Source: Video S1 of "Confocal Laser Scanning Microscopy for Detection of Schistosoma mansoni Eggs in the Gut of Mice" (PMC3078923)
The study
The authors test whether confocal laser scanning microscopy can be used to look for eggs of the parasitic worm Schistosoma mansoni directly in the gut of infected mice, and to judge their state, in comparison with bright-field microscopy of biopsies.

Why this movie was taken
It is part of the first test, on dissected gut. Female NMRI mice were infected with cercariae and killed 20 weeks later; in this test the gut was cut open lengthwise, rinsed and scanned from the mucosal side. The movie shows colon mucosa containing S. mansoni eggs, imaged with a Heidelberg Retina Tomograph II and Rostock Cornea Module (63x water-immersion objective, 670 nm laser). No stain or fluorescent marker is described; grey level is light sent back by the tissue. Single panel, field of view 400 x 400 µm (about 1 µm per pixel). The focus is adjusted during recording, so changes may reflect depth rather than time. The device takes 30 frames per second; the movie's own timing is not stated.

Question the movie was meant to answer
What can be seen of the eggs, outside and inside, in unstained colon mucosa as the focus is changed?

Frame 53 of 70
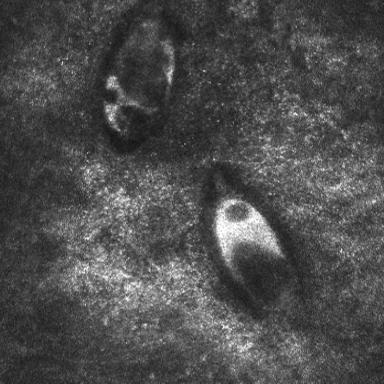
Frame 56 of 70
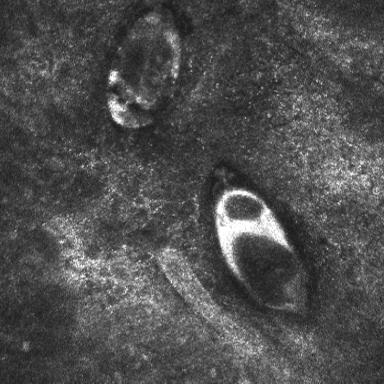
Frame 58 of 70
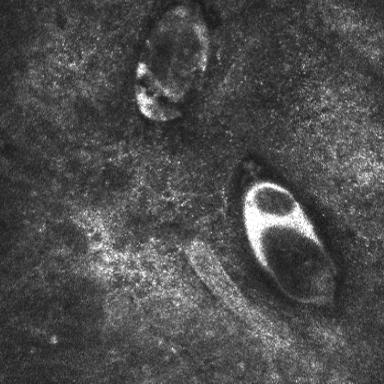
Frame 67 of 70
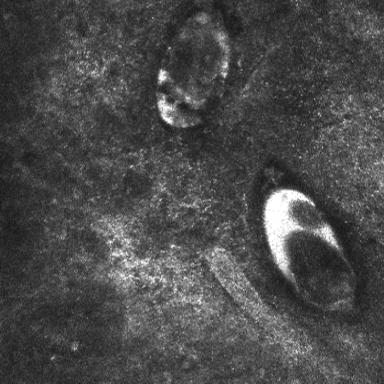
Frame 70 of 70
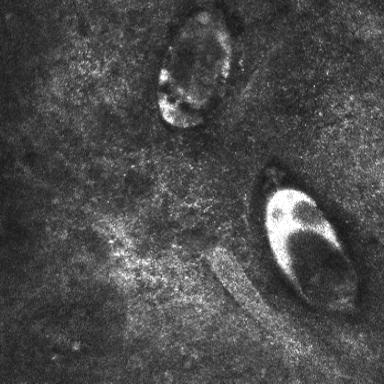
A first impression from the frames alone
Contents may roll around the egg's long axis rather than drift sideways. The large vesicle slides toward the flank away from the oblique band and narrows, dense material thickens on the opposite flank, and a small round inclusion emerges in that flank by frame 70, while the second egg and band keep the same focal pattern. A vesicle leaving on one side while another inclusion enters on the other is what a roll of the whole contents would give. Simple settling would more likely carry bodies in a common direction. A ciliated miracidium turning inside its shell could do this (established that miracidia are ciliated and can move in the egg; its application here is inference).

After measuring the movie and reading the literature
Droplets move inside a trapped worm egg
At nearly constant focus, a large droplet and a smaller one in one Schistosoma egg move along a curve around its blunt end while the shell, a neighbouring egg and the tissue stay still; this is not a plain roll about the egg's long axis, and its cause, perhaps stirring by the living larva, is untested.

This is one event in one of the two eggs of one movie. There is no killed-egg control and no time scale, and the curved path did not repeat in Video S2; what drives it is untested.

The egg is mature: a dark larva fills the spined end, and bright material with a large dark vesicle fills the blunt end. Is the late change only focus? No. With egg 2 and the oblique band as depth gauges, frames 58-70 stay within about one first-pass frame of the same depth, with a slight tilt, and the egg's outline near the pole is constant. After alignment the blunt cap of egg 1 varies about eight times as much as egg 2 (15.3 against 1.9). Contents moved inside a still shell.

The reader's picture of the movement needs correcting. The inclusion at frame 70 is not the first. An earlier one is on the left flank near frame 57 and passes over the blunt pole to the right, in the same sense as the vesicle; another then enters on the left at frames 68-70. Meanwhile the vesicle moves rightwards and about 14 px towards the spined end. A roll about the long axis cannot change a body's position along that axis, and a roll about any axis in the image plane would send both bodies along parallel lines. They are not parallel: the bounds are 2.9 px for either roll and 3.0 px for translation, against 1.3 px for a shared in-plane curve with fewer parameters. Over frames 57-62 alone the margin is smaller, and the curve's centre and angle depend on how the vesicle is tracked, so I claim curved movement, not a measured rotation. Some movement through the plane must exist, because a body enters and the vesicle's section shrinks late. The larva's front stays fixed and its flank shifts 3-5 px; "the whole contents" are not seen to turn.

Stirring by the living larva is my inference. Video S2 shows a moving larva in a still field, with inclusions appearing and leaving, and the source reports twitching in 4 of 28 mature colon eggs. Passive recirculation after the preceding field shift remains open.

The source does not mention movement in Video S1. A rotating S. mansoni larva inside its egg in water is in print, as are twitching, ciliary beating and large vacuoles in S. japonicum eggs. My few searches found no tracked droplets in an egg in tissue. This is a new case of a known kind.

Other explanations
1. Roll of the whole contents about the long axis (the reader's). For: the vesicle narrows at one flank and inclusion 2 enters at the other. Against: roll keeps L constant, but the vesicle goes about 14 px towards the spined end and inclusion 1 goes 6-8 px the other way; tilting the axis within the image plane does not rescue the full track. The larva's front is fixed and its edge moves only 3-5 px. As the motion of everything: about 7%. Spin of a near-axisymmetric larva alone would be unseen and is not excluded, nor is a 3D roll about an axis tilted out of the image plane as part of the stirring.

2. Passive relaxation: settling or recirculation after the field shifted by about 55 px in x (f55-70, mostly by f61). For: it follows that shift and slows; no control excludes it. Against: opposite axial displacements exclude simple common settling, and shell and egg 2 look undeformed. About 25%.

3. Focus or tilt. The drift is under 1 frame-index for most references; in first-pass f34-36 two frames moved the vesicle only 1-2 px against about 16 px here. The tilt is real but too small. Under 3%.

4. Splice or display artefact: the change is local to egg 1 with continuous frames. Saturation of the bright fluid inflates the egg 1 SD contrast but cannot move edges. Under 1%.

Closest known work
Nearest: PMC4931419 (passages opened): an S. mansoni miracidium rotating inside its egg in water, about 14.1 rpm. Same: motion inside the intact shell. Differs: hatching stimulus, isolated egg, the larva itself turns, no droplet paths.

PMC2575399 (passages opened): S. japonicum eggs in water; twitching, ciliary beating, large vacuoles in the lacuna becoming apparent, larva swinging across the shell. Same: moving larva and fluid vacuoles. Differs: species, water activation; passages read do not track vacuoles.

PMC3078923, the source (opened): twitching larvae in gut by the same method.

PMC3328486 (passages opened): same imaging in a patient; no miracidia seen.

What is left as new: only the droplet paths in one unhatched egg in tissue.

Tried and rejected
A rigid in-plane rotation of fixed angle was rejected as a measurement: centre and angle change with how the vesicle is tracked. Long-axis roll, roll about any in-plane axis, and common translation fit worse. The search for the same sweep in Video S2 found no long arc; many of its weak single-frame detections are noise. Watershed vesicle masks after f62 leak along the shell. A first inclusion detector missed the plainly visible inclusion 1 and its null was discarded. A saturated-threshold segmentation failed. Frames 25-29 could not be registered on the band, which is at another depth. No speed is given, because the movie's timing is not stated.

